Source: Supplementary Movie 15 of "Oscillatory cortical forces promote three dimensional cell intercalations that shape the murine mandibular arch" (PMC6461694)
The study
The authors ask how the mandibular part of the first branchial arch, a core of mesenchyme covered by a single-layered epithelium, gets its shape at about E9.0 to E9.75. They combine live imaging of intact embryos, mechanical measurements, modelling and mutants.

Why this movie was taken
It belongs to a group following small volumes of about 10-15 mesenchymal cells by live light sheet microscopy. Green is H2B-GFP, which labels nuclei; cell membranes are not visible in the frames shown. One 3D rendering in a box with X, Y and Z axes in µm (roughly 50 by 60 by 35 µm); the viewing angle differs between first and last frames, so apparent shifts can come from rotation. The printed clock runs from 00:00:00 to 02:00:00, read as hours; light sheet intervals were usually 10 min. Its full legend was not available: the middle region of the arch and a wild-type embryo of about 19-21 somites are likely but not confirmed. The thin green line is not explained.

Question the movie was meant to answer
How, if at all, do the positions of neighbouring mesenchymal nuclei relative to one another change over time?

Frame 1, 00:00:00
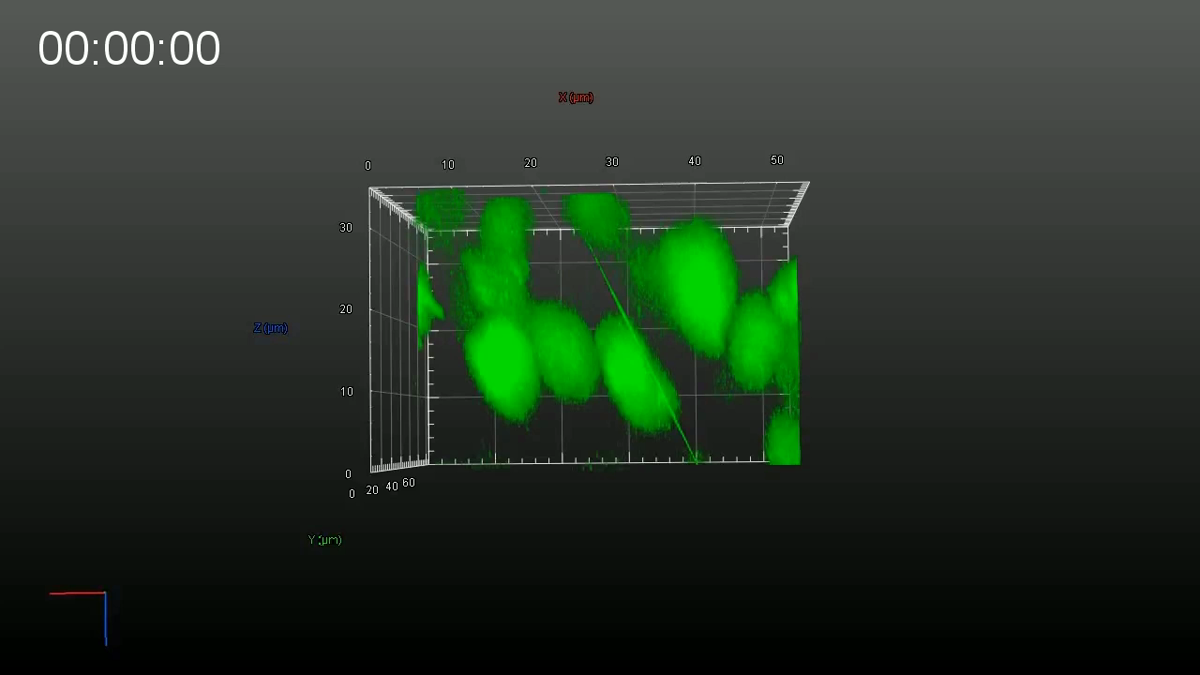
The mandibular arch at this stage is a bud of mesenchyme, mostly cranial neural crest cells around a mesodermal core, wrapped in a single-layered epithelium. Mesenchymal cells generally contact one another through protrusions and cell-cell adhesions within a hydrated matrix, so they can move in three dimensions. The tissue could therefore change shape as cells divide, deform together while keeping their neighbours, or slip past one another and exchange neighbours. The movie tests these possibilities by following the relative positions of nuclei for two hours.

H2B-GFP marks the chromatin of about ten nuclei, some cut off by the edge of the volume. The nuclei are smooth ovoids, without the condensed plates or paired chromatin masses of metaphase or anaphase, so the clearly visible cells are probably in interphase. Three lie side by side in a short row, and a large nucleus sits apart from them beside a smaller one. Several long axes tilt similarly, which could reflect shared cell orientation, although blur along Z may exaggerate their length. The dark gaps must hold unlabelled cytoplasm, membrane and matrix, so neighbouring nuclei suggest, but cannot prove, touching cells. This arrangement is the reference; one frame cannot reveal motion.

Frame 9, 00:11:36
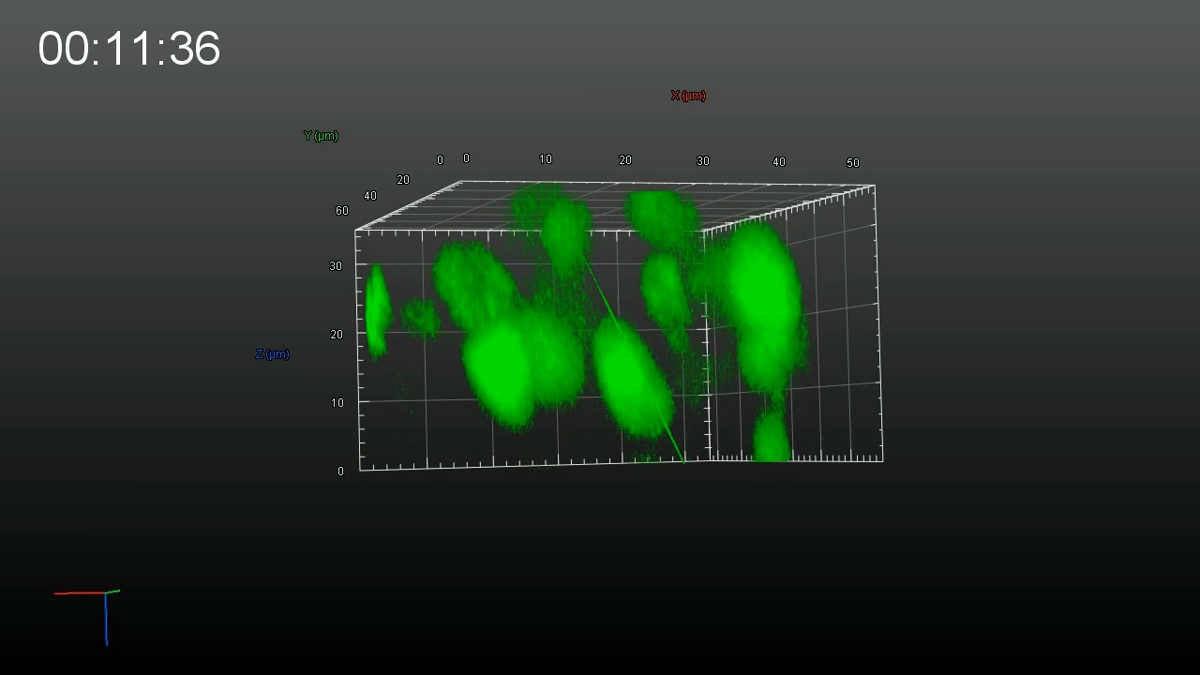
The mesenchymal cells show no clear neighbour exchange over these first twelve minutes. From clock 00:08:48 the view rotates around what looks like one acquired volume, and nuclei at different depths slide past one another together as it turns, so their apparent shifts cannot be read as migration. Movement of a micrometre or so between the first frame and the next one shown could be hidden by the change of angle.

The new angle tests the "row". Its first two nuclei now overlap, which is what a middle nucleus lying a few micrometres deeper would do. The three centres are still only about 10-11 µm apart in sequence, roughly one nuclear length, so they remain good candidates for neighbouring cells. A smaller nucleus previously hidden behind the large one is also exposed, showing that the mesenchyme is packed in three dimensions. The clearly visible nuclei remain smooth ovoids and none divides, so division has not rearranged this group. The tilt of several nuclei persists, compatible with shared cell orientation, though Z blur could still contribute.

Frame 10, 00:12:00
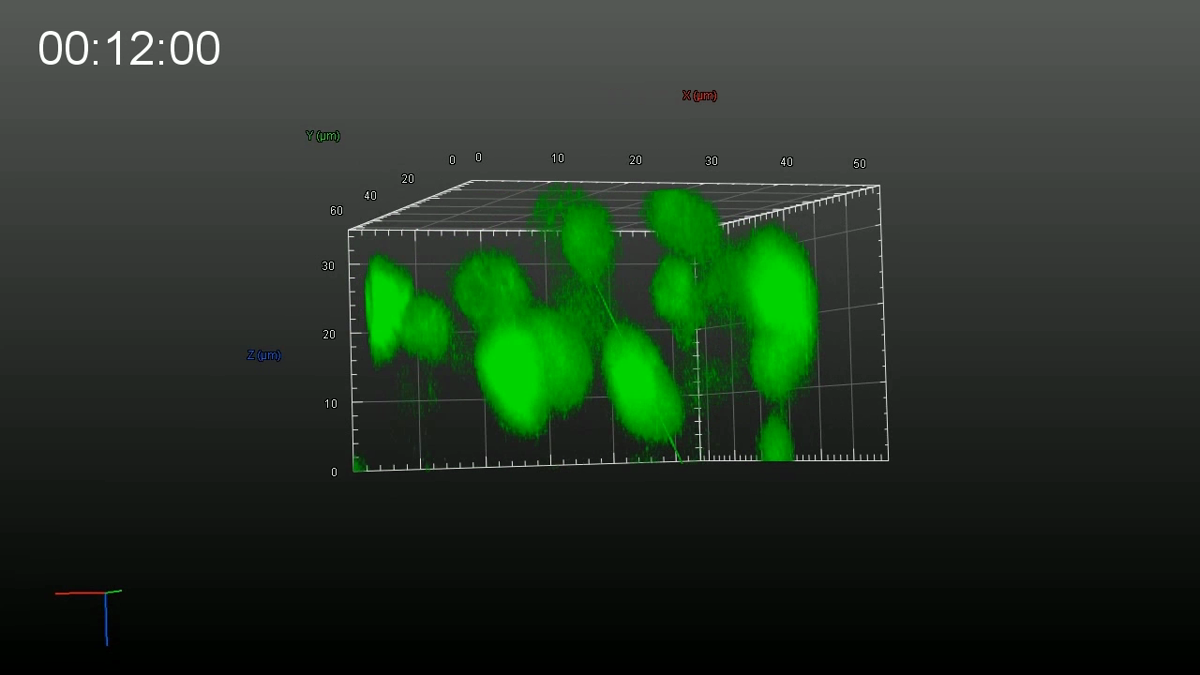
The labelled cells shift together by roughly 1.5-2.5 µm relative to the volume and keep their main neighbours. A nucleus cut off by the low-X boundary now extends further in, its smaller companion appears fuller, and the overlapping pair and the nucleus beside them move the same way. Mesenchymal cells could not crawl this far in 24 seconds, so the display has probably stepped to the next acquired time point. Shared movement most likely reflects tissue growth or embryo drift, neither of which requires cells to exchange neighbours.

Against that common shift, individual nuclei also change: the tilted nucleus above the pair looks rounder and less extended toward it. It may have turned or been reshaped as its cell and neighbours jostle, but the small change of view also contributes. No division is visible.

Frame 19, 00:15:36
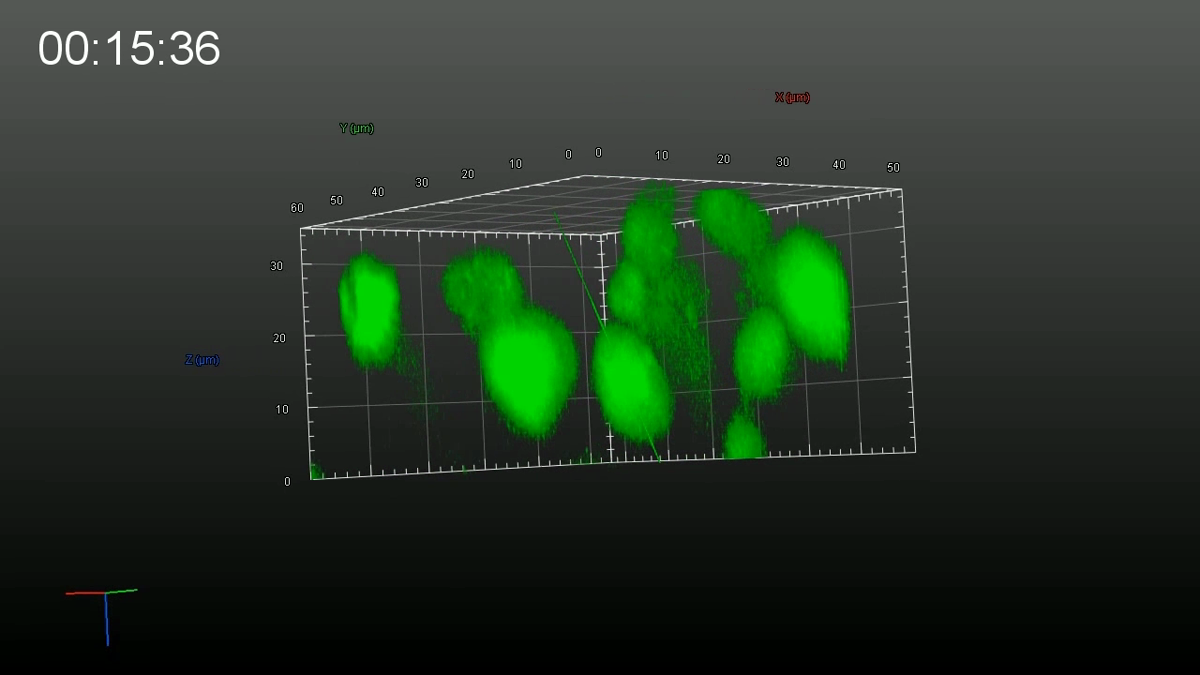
The mesenchymal cells do not visibly rearrange here. Nuclei at different depths change their apparent spacing smoothly as the volume turns, while their heights and shapes barely change, so this is probably one acquired time point seen from a new side. The apparent convergence of two upper nuclei and the merging of the lower pair are therefore overlap along the line of sight, not cells approaching or exchanging neighbours.

The turn does clarify the packing. The large nucleus and the smaller one beneath it now separate into two smooth bodies of unequal size, more consistent with two interphase cells than with a dividing one. Several nuclei stay elongated mainly along Z from this angle too. That could mean the cells share an orientation, but Z blur would give the same result, so alignment remains unproven. The straight line through one nucleus turns with the volume and extends beyond the nucleus on both sides; H2B-GFP labels chromatin, so it is unlikely to be a cell protrusion.

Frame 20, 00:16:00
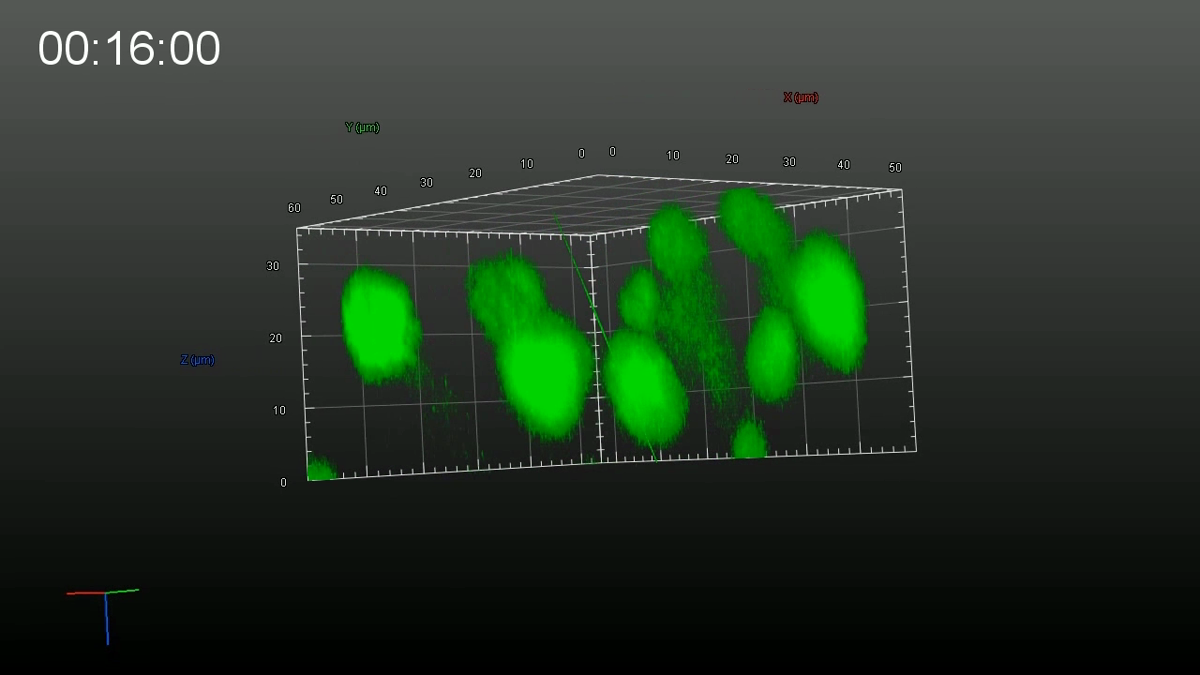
The mesenchymal cells shift again as a group, sliding about 2-3 µm the same way. Heights change less evenly: the nucleus at the far end of the volume appears to drop most, the upper one beside the small nucleus by about 1 µm, and most others by less than 1 µm. The far-end nucleus is still cut by the boundary and changes outline as it enters, so its apparent descent is not a clean measure of cell movement. Any relative movement here is therefore slight, perhaps local tissue deformation on top of the drift. The main neighbours stay the same: this is at most jostling, not exchange.

The far-end nucleus looks broader, and a fragment at the lower corner enlarges. Both fit tissue moving further into the volume, although the first could also have turned or changed shape. No mitotic figure or newly separated pair is visible.

The jump comes only four clock minutes after the last one, so acquired volumes are probably about four minutes apart, if the clock is accurate.

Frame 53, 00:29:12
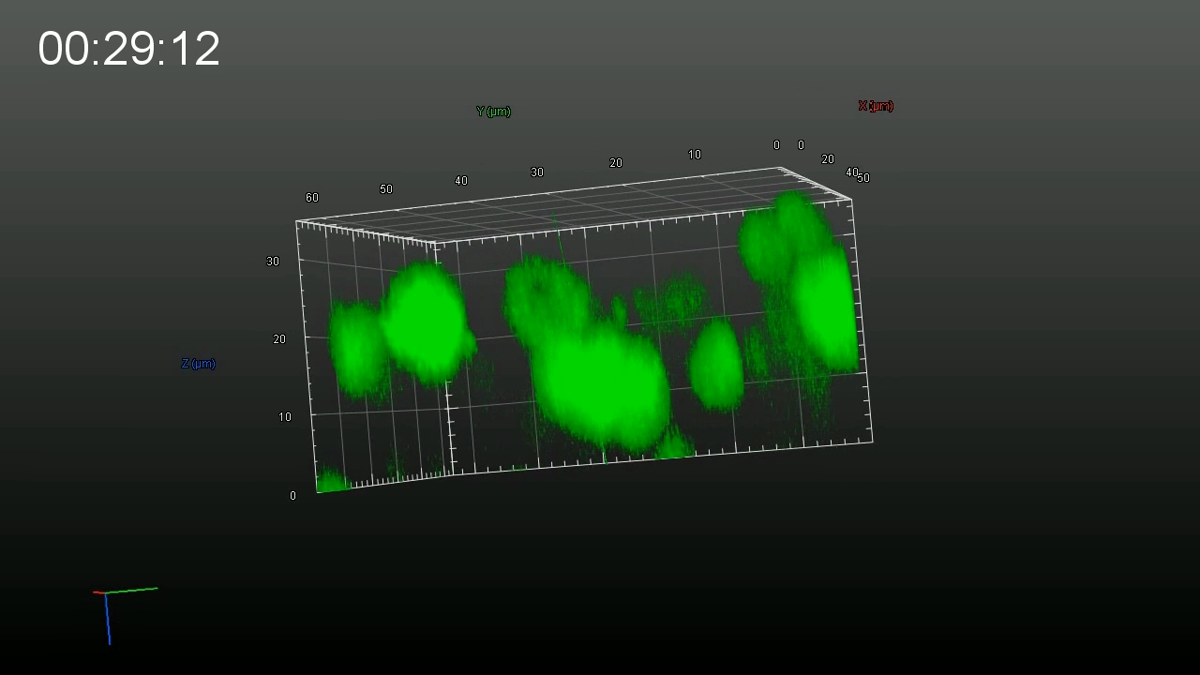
The mesenchymal cells are carried along together again here: near clock 00:28:00 the overlapping pair's bright nucleus, its oblique neighbour, the dim nucleus above them and the small upper nuclei all step about 2 µm the same way, toward the low-Y end. The nuclei at the opposite end move less than 1 µm, so the group may be stretching slightly, though the line of sight hides part of their motion. Tissue growth or embryo drift explains the shared part. For the twelve clock minutes before this step the display repeats one volume, first with a still view and then while turning, so it says nothing about whether the tissue moved then.

Most other change is parallax. A dimmer nucleus emerges from behind the large one at the far end, and the two bright central nuclei merge into one outline. Neither is a division or a contact forming, since both change progressively with the turn and no condensed chromatin is seen. The dim nucleus above that pair now has a darker spot, possibly a nucleolus, which would fit interphase.

Small irregular chromatin signals also appear beside the small nucleus. They could be parts of a dim nucleus previously hidden, or fragments of a dying cell; nothing here distinguishes these.

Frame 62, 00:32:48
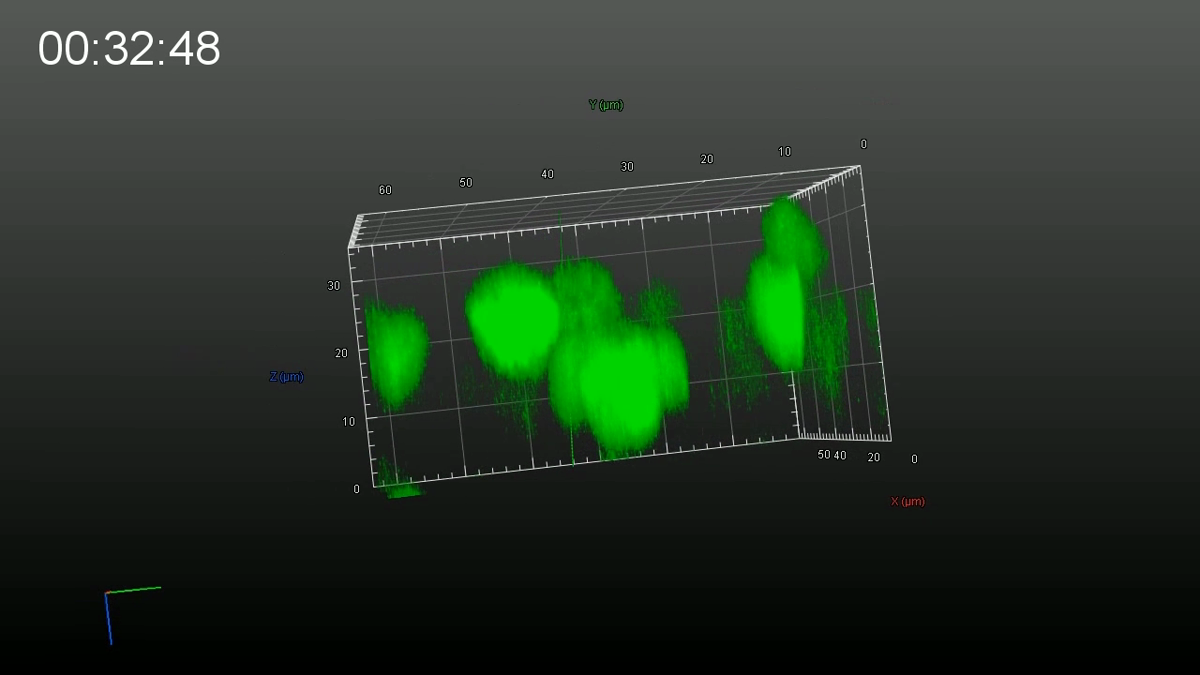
The mesenchymal cells make another small shift together, without a visible neighbour exchange. Most of this interval is parallax as the volume turns, but near clock 00:32:00 the dim nucleus, the central pair and the upper nuclei step by roughly 1.5 µm toward the low-Y end. The large nucleus appears to move further, about 2.5 µm, partly because its outline changes. The dim nucleus passes from being centred on the thin straight line to lying beside it, while the line keeps turning smoothly. The line is therefore probably not attached to that cell. Such an abrupt, shared step fits a new acquired volume, with tissue growth or embryo drift carrying the cells along.

The large nucleus also loses small bumps on its outline, perhaps from slight reshaping, turning or the new angle. Its contact with the dim nucleus and the small nucleus slipping behind the central pair are overlaps in depth, not new neighbours. The pair separates into two smooth bodies again, with no mitotic figure. The irregular chromatin signals now form one faint patch, slightly favouring a dim nucleus over dying-cell fragments.

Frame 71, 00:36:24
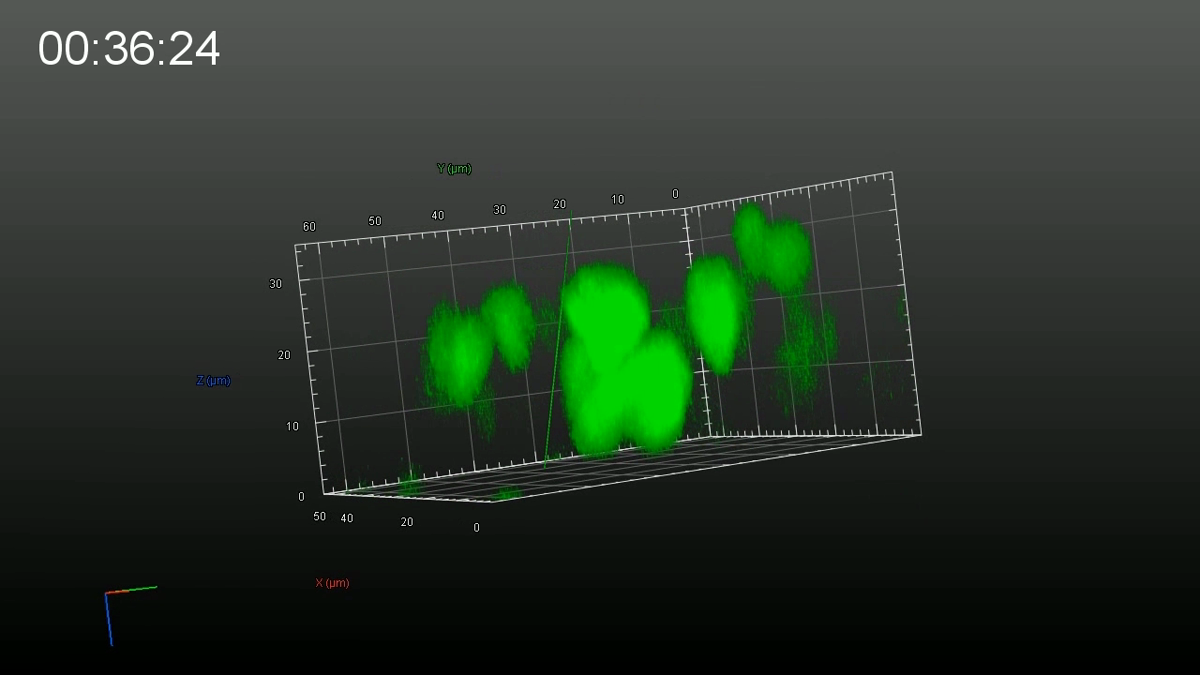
The mesenchymal cells continue their shared movement: near clock 00:36:00 the large nucleus, the central pair, the dimmer nucleus at the high-Y end and the upper pair step again by about 1-1.5 µm toward the low-Y end, without visibly changing neighbours. Repeated steps in one direction look more like tissue advance or sustained embryo drift than random jostling. The rest of what shifts is the turning view, in which nuclei keep their heights as they slide past one another.

The turn does reveal deeper neighbours. A smaller nucleus, previously hidden, emerges steadily from behind the large one, while the dim nucleus on its other side slips out of sight. At least two cells therefore lie behind the large nucleus, so neighbours cannot be counted from a single angle.

The central pair now diverges into two ovoids beneath the large nucleus, and the elongated body at the opposite end resolves into two nuclei. Both separations develop gradually with the turn and involve no condensed chromatin, so these are probably interphase neighbours rather than sisters parting after division. The large nucleus sitting over the pair is likewise overlap, not proof of a new contact.

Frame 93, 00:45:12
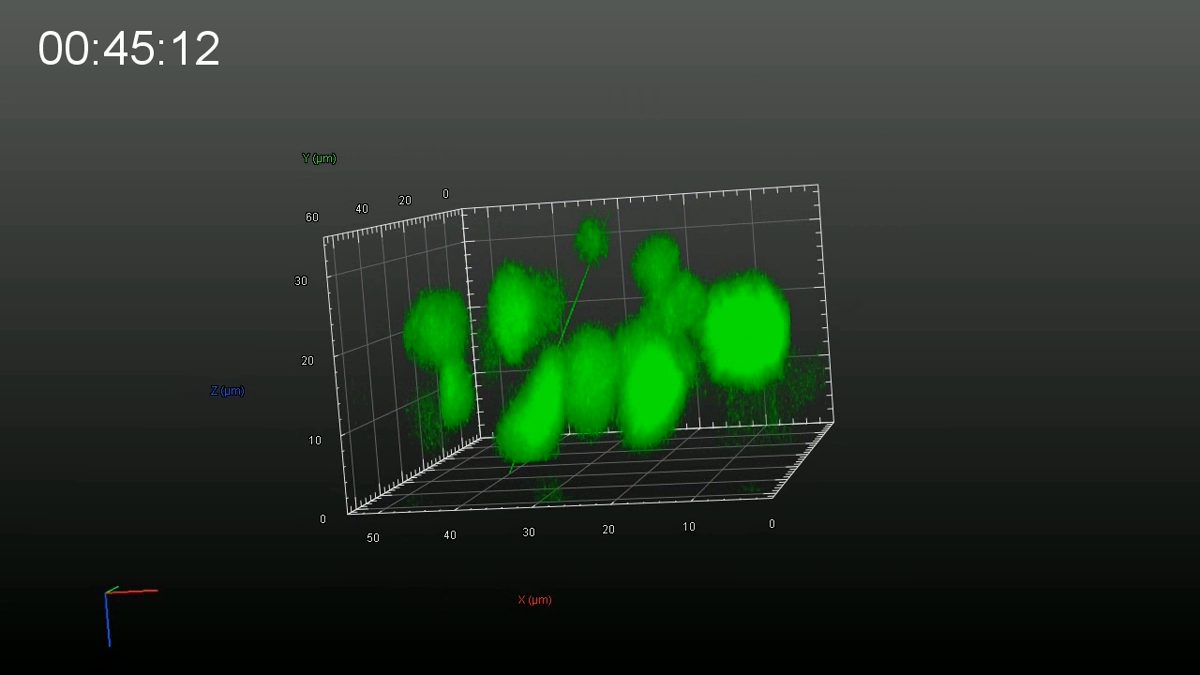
The mesenchymal cells mostly keep their arrangement, but one peripheral cell changes in a way rotation cannot easily explain. The uppermost nucleus stays a full ovoid through most of the turn, then becomes a smaller, dimmer body by clock 00:45:12. It lies within about 5 µm of the low-Y face, toward which the whole group has been moving, so it has probably been carried partly out through that side. Condensing chromatin, in mitosis or cell death, should usually look brighter. The large nucleus loses its bumps and looks rounder when a new volume appears near 00:44:00, with slight turning or reshaping possible. The view now faces along Y, so further movement toward low Y runs mostly along the line of sight and is hard to see.

The new angle also shows that a third, dimmer nucleus lies between the two bright central ones. It is the middle member of the original row of three, so that order has survived 45 minutes. One bright nucleus is elongated obliquely to Z, and its lean appears mirrored compared with the opposite view at the start, as a real tilt should; blur along Z alone would not produce this. No neighbour exchange can be established.

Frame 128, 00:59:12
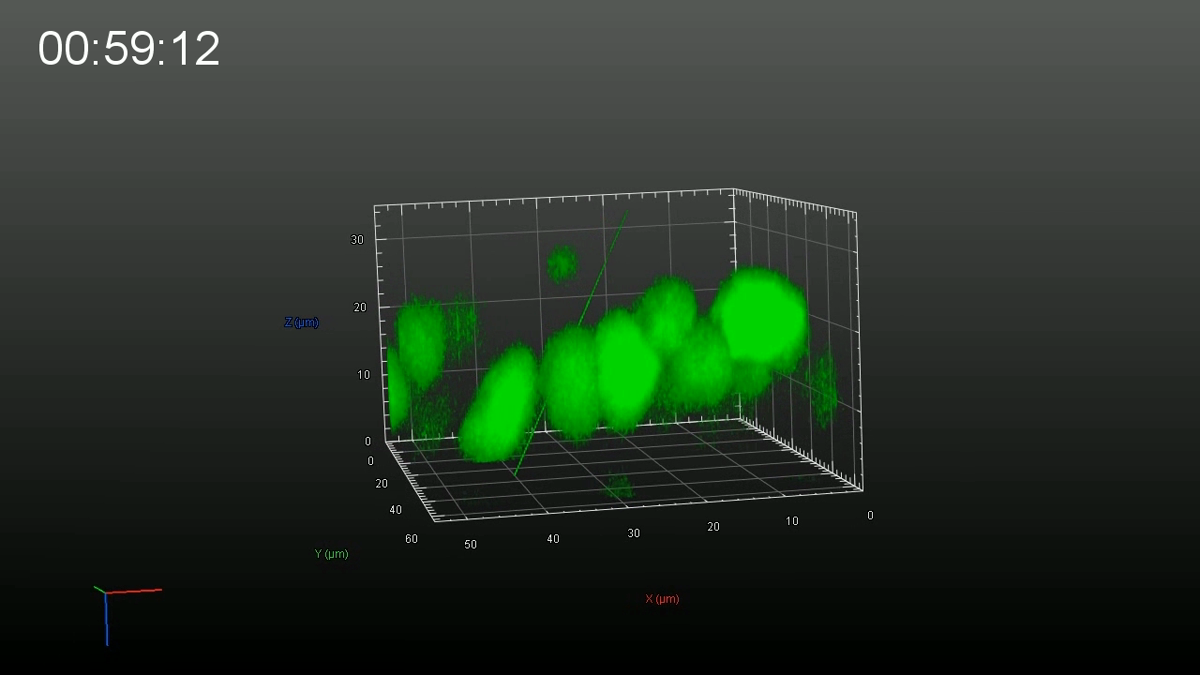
The mesenchyme is carrying cells out through the low-Y face of the imaged volume, while the cells inside keep their neighbours but shift slightly against one another. The uppermost nucleus shrinks to a fragment and is gone by 00:52:24; the nucleus below it dwindles in turn; and the bright nucleus at the end opposite the large one thins to sparse signal by 00:52:00. All three lie against that face. Since clock 00:12:00 the interior nuclei have moved about 8 µm toward high X and 9-10 µm toward low Y, so drift or tissue movement explains the losses better than death or division; no condensed or brighter chromatin appears.

From 00:48 to 00:59 the view is nearly still, so volumes can be compared directly. At 00:52 and 00:56 the obliquely elongated nucleus and the dim middle one hardly move, while the bright nucleus beside them rises about 1.5 µm and the large nucleus rises, then spreads sideways by about 2 µm. This is genuine relative movement of neighbours, though nuclei may also turn or reshape inside stationary cells. Their order is unchanged, and the wider gap that later opens beside the oblique nucleus is mostly parallax. The steps fit volumes about four clock minutes apart.

